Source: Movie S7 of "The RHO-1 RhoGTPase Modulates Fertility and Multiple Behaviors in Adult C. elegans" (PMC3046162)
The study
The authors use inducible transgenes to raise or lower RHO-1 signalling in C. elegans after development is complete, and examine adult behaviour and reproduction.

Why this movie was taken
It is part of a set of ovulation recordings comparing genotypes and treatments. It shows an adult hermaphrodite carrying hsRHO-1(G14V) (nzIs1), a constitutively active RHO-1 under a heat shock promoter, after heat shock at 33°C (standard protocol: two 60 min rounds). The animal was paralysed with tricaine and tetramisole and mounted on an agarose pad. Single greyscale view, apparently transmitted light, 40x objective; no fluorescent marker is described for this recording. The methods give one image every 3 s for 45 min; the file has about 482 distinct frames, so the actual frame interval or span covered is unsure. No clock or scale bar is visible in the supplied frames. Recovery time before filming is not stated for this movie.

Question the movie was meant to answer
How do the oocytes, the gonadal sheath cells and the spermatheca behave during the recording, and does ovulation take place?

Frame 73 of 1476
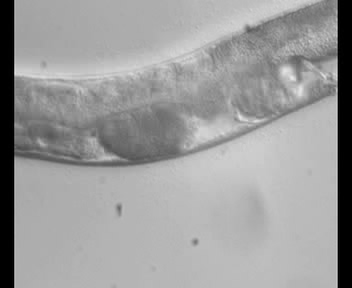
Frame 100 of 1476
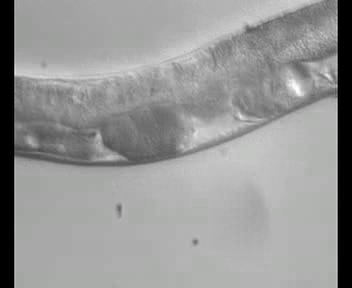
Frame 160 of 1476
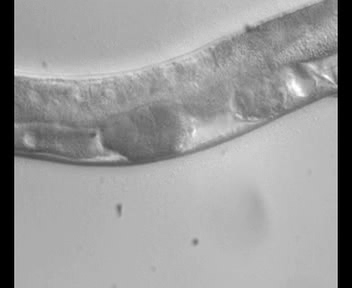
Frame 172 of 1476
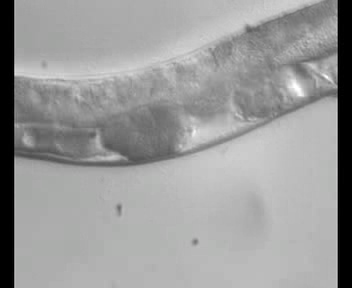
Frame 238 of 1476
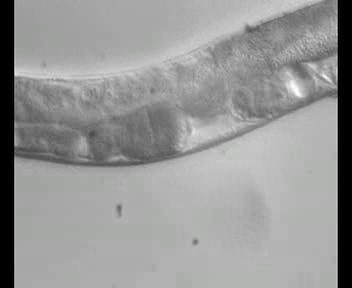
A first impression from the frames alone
The sheath alternates between brief twitches and two long holds, and the holds may be ovulation-like contractions with no ovulation. Seen: the file is gathered into an oval and held without twitching in two episodes (about frames 73-229 and 1126-1339). Between them lie many twitches that recover within seconds. The two onsets are about 1050 file frames apart, roughly 17 min at the stated 3 s per distinct image. Known: a wild-type arm ovulates about every 20 min, with strong contractions around ovulation. Inference: the sheath may be running a slow ovulatory programme uncoupled from oocyte maturation and spermathecal opening. Alternatively, basal twitches may sometimes fuse into tonic contraction because active RHO-1 slows myosin relaxation. Two episodes cannot establish a period, and the true frame interval is uncertain.

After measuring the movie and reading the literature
Egg tube clamps twice without passing an egg
In one filmed worm with over-active Rho, the file of unfertilised eggs was gathered and held still twice, for minutes rather than seconds, between runs of quick twitches, and no egg passed on; whether these were misfired ovulation attempts or eggs trapped and pushed backwards, as the authors say, cannot be settled from this film.

The decisive tests are missing: no tissue label, no nuclear marker, no heat-shocked wild-type film, and only one heat-shocked animal. What follows concerns two holds in one arm of one animal.

The observation is real. Kymographs along the arm show two smooth plateaus, about file frames 50-225 and 1085-1335, around a long run of jerky movement. A shape-change index sits near an intestinal control in both holds and is some 8 to 30 times higher between them. The visible arm beyond the gathered oocytes is quiet too.

Three details change the picture. The first hold does not pass straight to twitching: a cell jumps distally at about 225, and the file relaxes smoothly until about 345. The second ends abruptly at 1333-1342, when the distal cell leaves the oval backwards and turns pale; twitching had barely returned when the film stopped. And the whole field steps at 637-640, perhaps a refocus or a cut, so the 17 min interval should not be used.

What contracts? In both holds the file shortens and thickens, and the bright granular zone at its proximal end moves 5 and 8 pixels distally, while embryo and vulva move 0-2. If that zone is the closed spermatheca, a shortening sheath is pulling on it. Against this, an intestinal patch moved 7 pixels in the second hold, though matched poorly, and automatic edge tracking was inconsistent. Pale nucleus-like spots in the second hold hint at immature oocytes, but focus drifts.

Is it ovulatory? In wild type, contraction builds up as the oocyte enters. Here twitches shrink before the second hold, and the wild-type quiet afterwards is only slightly below its baseline. Plain tonic contraction fits equally well.

The authors read the film differently: many more contractions, no ovulation, and oocytes that could not leave the spermatheca and were sometimes pushed out backwards. Then the oval is a loaded spermatheca, and the distal jump at the end of both holds is expulsion. Several cells in the oval and a bright zone outside it speak against. I favour the sheath at about 0.55 and their reading at about 0.33.

None of three other films shows a held oval. Backward return of oocytes is known in other mutants, and RHO-1 acts in sheath contraction. What is left as new is narrow: twitches and holds are distinct in this animal, which the paper does not say. Any role of RHO-1 in the holds is untested.

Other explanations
1. The authors' reading, about 0.33: oocytes sit in the spermatheca, cannot leave to the uterus and are pushed out backwards. The oval is a loaded spermatheca; 225 and 1336 are expulsions. For: bag-like outline, distal jump at the end of 2 of 2 holds, little sheath movement while the oocyte is in the spermatheca in S5. Against: two or more cells in the oval, bright zone outside it and shifted towards it; no cell seen crossing a valve. Missing test: spermathecal wall label.
2. Damage or rigor after heat shock, about 0.1 as main cause: the cell leaving at 1336 turns pale and ragged and the paper says animals die within hours. Against: hold 1 recovers fully to twitching. Missing test: viability afterwards.
3. Artefact, below 0.02: focus drifts and the field steps at 637-640, but dust moves 0 px and embryo 0-1 px while the oval changes shape, and neither hold coincides with the step.
4. A slow clock of about 17 min: two onsets with a possible cut between them; not testable.

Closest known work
Nearest: PMC3046162 (source, opened): same film; more sheath contractions, no ovulation, backward expulsion. Left as new: only the separation of brief twitches from two twitch-free holds, with their timing, in one animal.
PMC3650001 (filamin/PLC-1, passages opened): an oocyte fails to exit the spermatheca and returns to the ovary; matches the authors' reading; no long sheath hold in the passages read.
PMC7340503 (PIEZO, passages opened): oocytes fail to enter and slide back, or are pinched at the distal valve; attributed to incomplete sheath constriction, the opposite of a hold.
PMC6473838 (review, passages opened): RHO-1, LET-502 and VAV-1 act in sheath contraction, ROCK in the distal neck and valve, SPV-1 restrains RHO-1; makes sustained contraction under active RHO-1 unsurprising.
PMC5148669 (formins, passages opened): slow or failed entry, broken oocytes.
PMC491848 and PMC111133: tried, not in the open collection. Ovulatory contractions without spermathecal opening in lin-3/let-23 mutants: recalled only, not checked.

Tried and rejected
Raw frame differences were dominated by global flicker; replaced by spatially high-passed, contrast-normalised measures. Gradient tracking of the proximal border jumped between edges; replaced by patch matching, which itself gave a poor and contrary intestine match in hold 2. The twitch threshold set on S7 finds nothing in S5 (maximum about 0.04), S6 or S8 (maximum 0.05), although the authors report increased contractions in S8; so rates are not compared across films, and absence of twitches there is not claimed. Periodicity and the 17 min interval: rejected.

